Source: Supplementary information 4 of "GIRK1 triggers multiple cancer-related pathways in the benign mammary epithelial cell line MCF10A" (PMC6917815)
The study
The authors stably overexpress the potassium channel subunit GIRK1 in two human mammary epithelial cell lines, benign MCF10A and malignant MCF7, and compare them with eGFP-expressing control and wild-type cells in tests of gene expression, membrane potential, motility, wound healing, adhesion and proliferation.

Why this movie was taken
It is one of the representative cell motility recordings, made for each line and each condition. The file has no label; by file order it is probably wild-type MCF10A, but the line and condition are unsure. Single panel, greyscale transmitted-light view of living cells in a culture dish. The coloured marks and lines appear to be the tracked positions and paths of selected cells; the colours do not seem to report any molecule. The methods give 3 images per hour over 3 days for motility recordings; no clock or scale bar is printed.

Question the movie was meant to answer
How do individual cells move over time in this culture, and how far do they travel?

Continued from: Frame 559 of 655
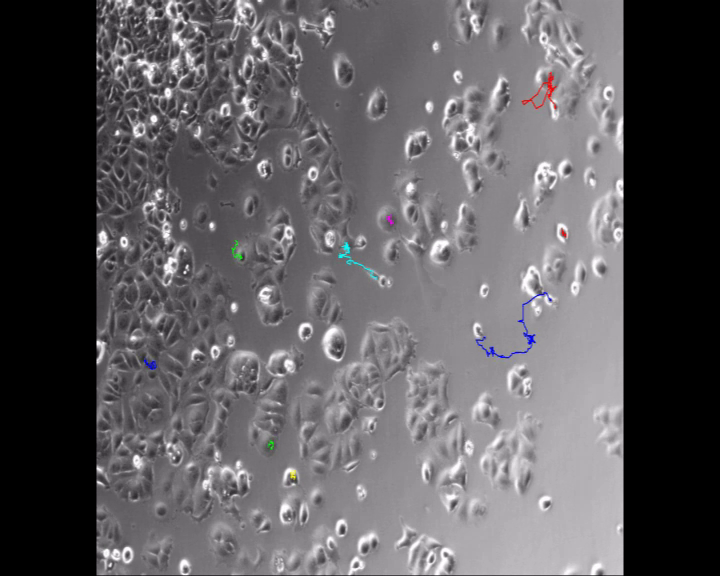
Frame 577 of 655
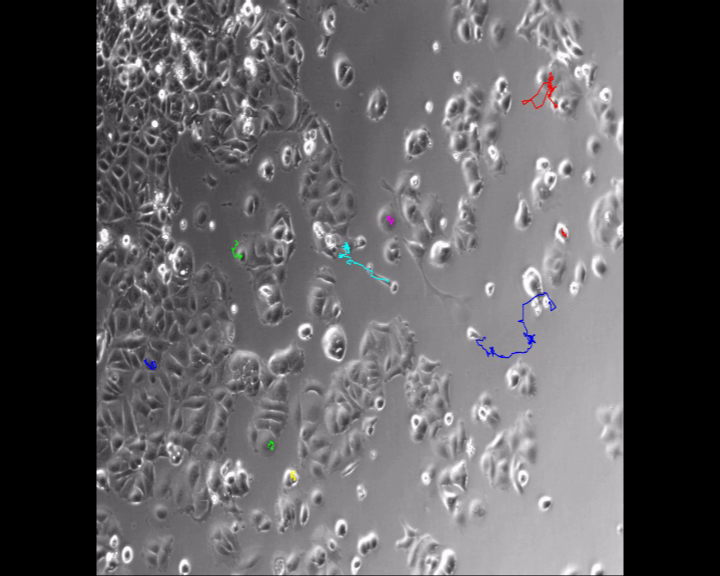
Cells at the elongated island's margin keep cycling through rounding and division. Its single round edge cell elongates by frame 562 and flattens by 565. At the island's upper end one flat cell contracts by 565 and its neighbour by 569, so the two touching spheres at 573 come from two adjacent cells, not one dividing mother. By 577 the upper sphere looks two-lobed, so it is probably dividing, while the lower is still round. The compact edge pair beside them and the lumpy isolated cell have still not spread, so their fates stay open.

The dense upper-left sheet pushes a thin, smooth-edged lamella across its inner corner from about 565, spreading onto bare dish probably by actin-driven protrusion. The lamella below the magenta-tracked cell becomes a long, curved process, as if its tip grips while the rest narrows under tension.

The cyan-tracked cell stretches and continues fairly straight, showing sustained polarity. The formerly isolated right-hand cell turns back along the cluster, so contact redirects it rather than stopping it; the upper-right tracked cell gains little. Lower down, one bright body turns spiky and granular, possibly dying, while nearby island cells round, possibly for mitosis.

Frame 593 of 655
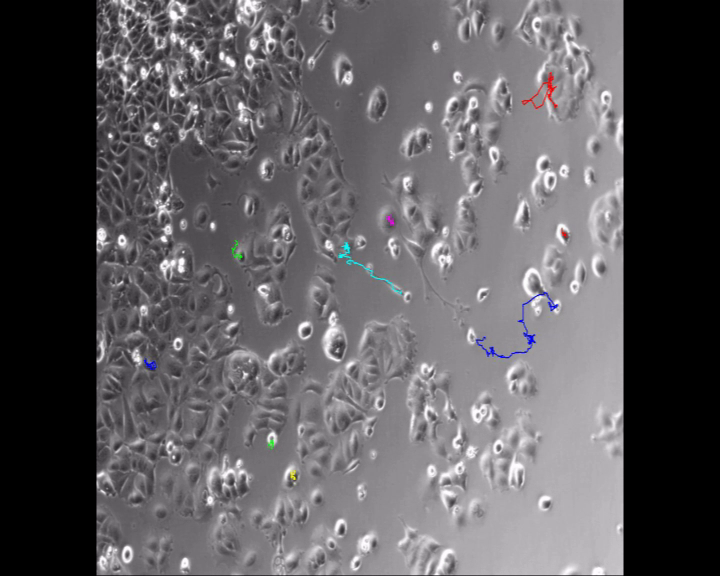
Newly rounded cells along the elongated island are being built back into the epithelium. At its upper end the upper of the two spheres flattens first, by about frame 580; the lower one elongates into a bright oval and flattens into the layer by 588-593. The neighbouring compact pair loses its halo and spreads into flat cells by 593, filling the corner where the island meets the upper-left sheet. Bright bodies at the lower end flatten too, leaving one still round. Renewed integrin adhesion, then cadherin contact, probably drives this.

Other cells release their grip. The lower green-tracked cell stays domed until 585 and is a bright sphere by 588, so mitotic entry is likely, though no daughters are visible yet. The island right of the lower-middle group tears into separate bodies and thin strands from 585, probably as contraction overcomes adhesion.

The curved process below the magenta-tracked cell thins while its tip branches, supporting an anchored end under tension. The cyan-tracked cell advances another body length or more nearly straight, whereas the blue-tracked cell by the right-hand cluster barely moves.

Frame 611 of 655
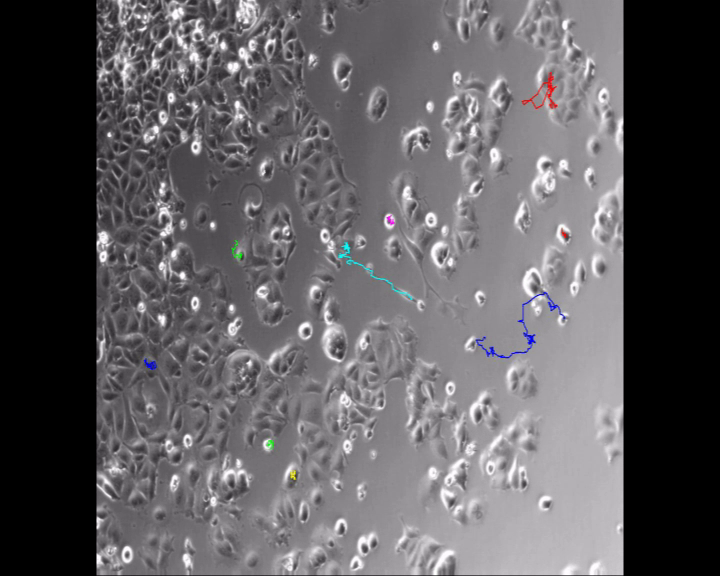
Cells at island edges and in the open gaps keep switching between gripped and rounded states. The magenta-tracked cell stays flat until frame 605, then is a bright sphere by 608, probably entering mitosis; a cell just beside it also rounds, as does one at the inner corner of the dense sheet. No daughters are visible yet. The lower green-tracked cell has stayed round since 588 without dividing, so a slow mitosis or simple loss of grip are both possible.

The reverse also occurs. Above the upper green-tracked cell, a compact isolated cell spreads a thin lamella with a smooth, curved rim by 605, probably by actin-driven protrusion, while its body hardly shifts. Bright bodies at the sheet's margin flatten into the layer by 611. The island that tore into strands has re-spread by about 602, so that break was largely temporary.

The cyan-tracked cell advances almost straight by about another body length, keeping its polarity, whereas the blue-tracked cell by the right-hand cluster only edges outward.

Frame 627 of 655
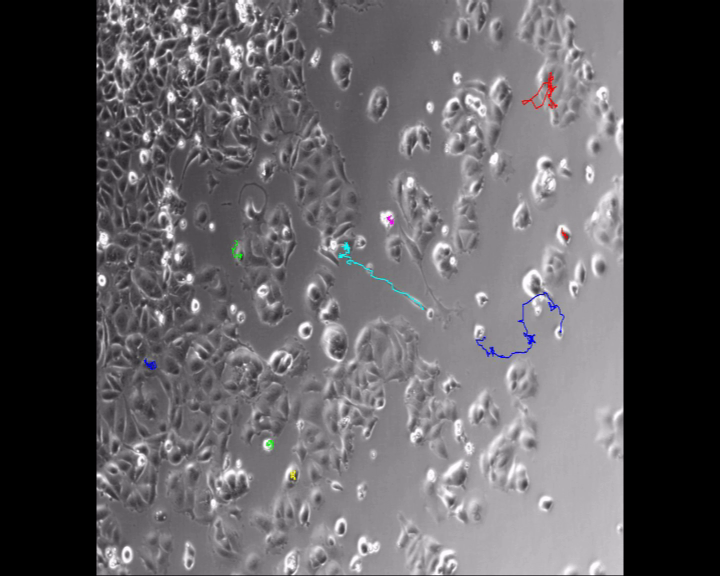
Margin cells finish rounding by re-gripping the dish, and one probes the gap strongly. The cell that was round at the dense sheet's inner corner flattens behind a thin lamella by frame 616. By 624 that corner sends a long, tapered process onto bare dish along the sheet's edge, probably a newly spread cell polarising through actin-driven protrusion; it shortens little by 627.

The round neighbour of the magenta-tracked cell becomes two touching bodies by 615, and both flatten into the island by 624-627, a likely division. The magenta-tracked cell stays spherical until 624, then turns broad and lobed, which fits cytokinesis or blebbing. In the upper right-centre cluster, two bright touching bodies appear by 624, another likely division, and an edge cell of the elongated island rounds by 616 and is already lowering by 627. The lower green-tracked cell remains round about 40 frames after its rounding, several times longer than the cells that divided, making ordinary mitosis less likely.

The cyan-tracked cell keeps both its heading and its pace as it nears the branched process, while the blue-tracked cell turns and gains about a body length.

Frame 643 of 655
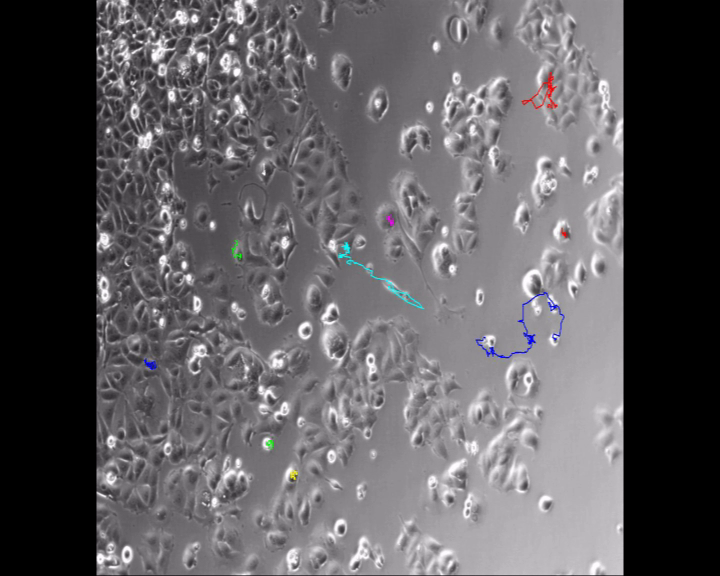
The most persistent migrant reverses. The cyan-tracked cell reaches the end of its straight path near the branched process by about frame 632, rounds up, and is swept back almost parallel to its outward route by 641. The return covers about three rounded-cell diameters in roughly ten frames, several times faster than the outward run. That speed fits recoil along its stretched, still anchored rear at least as well as a new front at the old tail; contact inhibition near the process is a possible trigger. The blue-tracked cell only curves a little further round the cluster.

The long process at the dense sheet's inner corner is gone by 638, and the cells there lie along the edge, so this protrusion was probing and did not lead an advance.

The magenta-tracked cell loses its sphere by about 632 and settles into a low dome. Recovery argues against death, but without distinct daughters I cannot confirm cytokinesis.

In the lower-middle island, a cell brightens by 632 and forms two touching bodies by 638, a likely division. Near the top, an enlarged oval cell shows a central bar at 643, possibly a metaphase plate. Bright bodies gather above the lower green-tracked cell, which stays round.

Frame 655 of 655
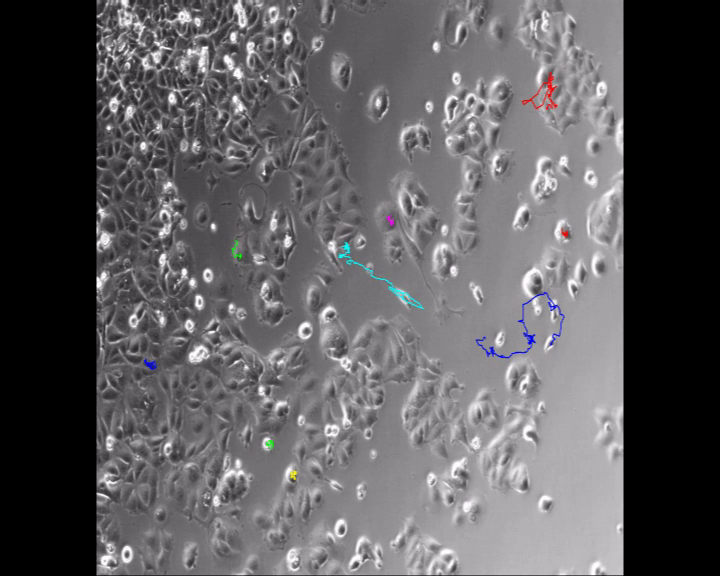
The cells end as they have behaved throughout: most hold their ground while rounding, dividing and re-spreading. The two touching bodies in the lower-middle island flatten into the layer, supporting that division, and another touching pair stands out to their left by frame 655. Beside the upper green-tracked cell, an island cell is bright and round by 651 and two-lobed by 655, probably dividing; just below the dense sheet's edge nearby, a flat cell becomes a sphere between 653 and 655, so loss of grip is quick. The magenta-tracked cell flattens further, without clear daughters.

The bar in the oval cell near the top shifts to one side as a curved, cell-sized body, so it was probably not a metaphase plate but a contracted body within a thin rim.

The cyan-tracked cell stretches and moves outward again along its own line, so it keeps its axis through the reversal, as expected if the old front resumes after a recoil. The blue-tracked cell elongates but gains little distance. Overall, sustained travel remains exceptional among the tracked cells, whatever this line proves to be.

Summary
Cells grip the dish through integrins, spread by actin protrusion and bind neighbours, probably through cadherins; these molecules are inferred. Scattered cells and small clusters (frame 1) compacted into islands by frames 83-161. From about frame 223, islands grew by spreading, merging and dividing; cell-covered area rose from roughly 37% to 71% of the field. The cycle of rounding, two bodies and re-flattening was clear at frames 401-419 and 411-433 (adjacent cells), 447-465, 455-468 and 538-555. Groups of cells also rounded and re-spread, so most rounding was neither death nor lasting detachment. Thin bridges failed (328-347), whereas broad contacts filled gaps. By frame 577 the upper-left groups formed a dense sheet, and by 655 it had joined the elongated island, while bare dish remained on the right.

Each camera image is held for about 3.6 movie frames (about 7 in the first 60), giving about 175 distinct images. At the stated 3 images per hour this is about 58 hours, or 11 frames per hour, so rounding to two bodies takes roughly an hour. Without a clock this stays an estimate. The cohesive, slow-moving islands resemble one of the two kinds of motility recording in the study and not its fast, scattering cells, so MCF7 is more likely than MCF10A; this is not proven.

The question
The movie answers it partly. Distances are in rounded-cell diameters, corrected for the squeezed image width. Of nine tracked cells, six never got more than about one and a half diameters from their start. The upper-right tracked cell made a looped excursion (193-229) with a net gain under two diameters. The isolated right-hand cell alternated tangles with directed runs, travelling at least about 18 diameters but ending about six from its origin. The mid-field tracked cell stayed put until it divided (483-501); the tracked daughter then ran nearly straight for about eight diameters (523-632), was swept back quickly (633-641) and moved outward again. Absolute speeds need a scale bar, and the uncertain line and condition prevent any conclusion about GIRK1.

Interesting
1. Several isolated cells rounded, formed two lobes, then returned to one outline: magenta-tracked (229-265), lower green-tracked (211-229), yellow-tracked (501-529) and the untracked cell beside the elongated island (541-551). Island cells more often gave two clearly separate flat daughters. Isolated cells may fail or reverse cytokinesis and become binucleate; alternatively their daughters simply overlap. Integrin adhesion supports completion of cytokinesis in other cells (PMC9791049). The shapes are fairly sure, the cause unknown. Test with nuclear and membrane reporters, and plating at different densities or adhesion strengths.

2. Neighbouring cells often rounded together: two in the lower-right island and two near mid-field at 447, and four in and beside the elongated island by 541, one of them isolated. Shared cell-cycle timing, for example from sister cells, could explain this, as could chance; the isolated case argues against a purely edge effect. Test with FUCCI and lineage tracking, using randomised times and positions as control.

3. The mid-field tracked body split in two without rounding (427-433), the tracked part then divided normally, and its daughter alone became persistent. Its reversal was several times faster than its run, suggesting recoil of an anchored tail instead of a new front. This is one cell, so confidence is low. Test with adhesion, Rac activity and centrosome reporters, with and without GIRK1.

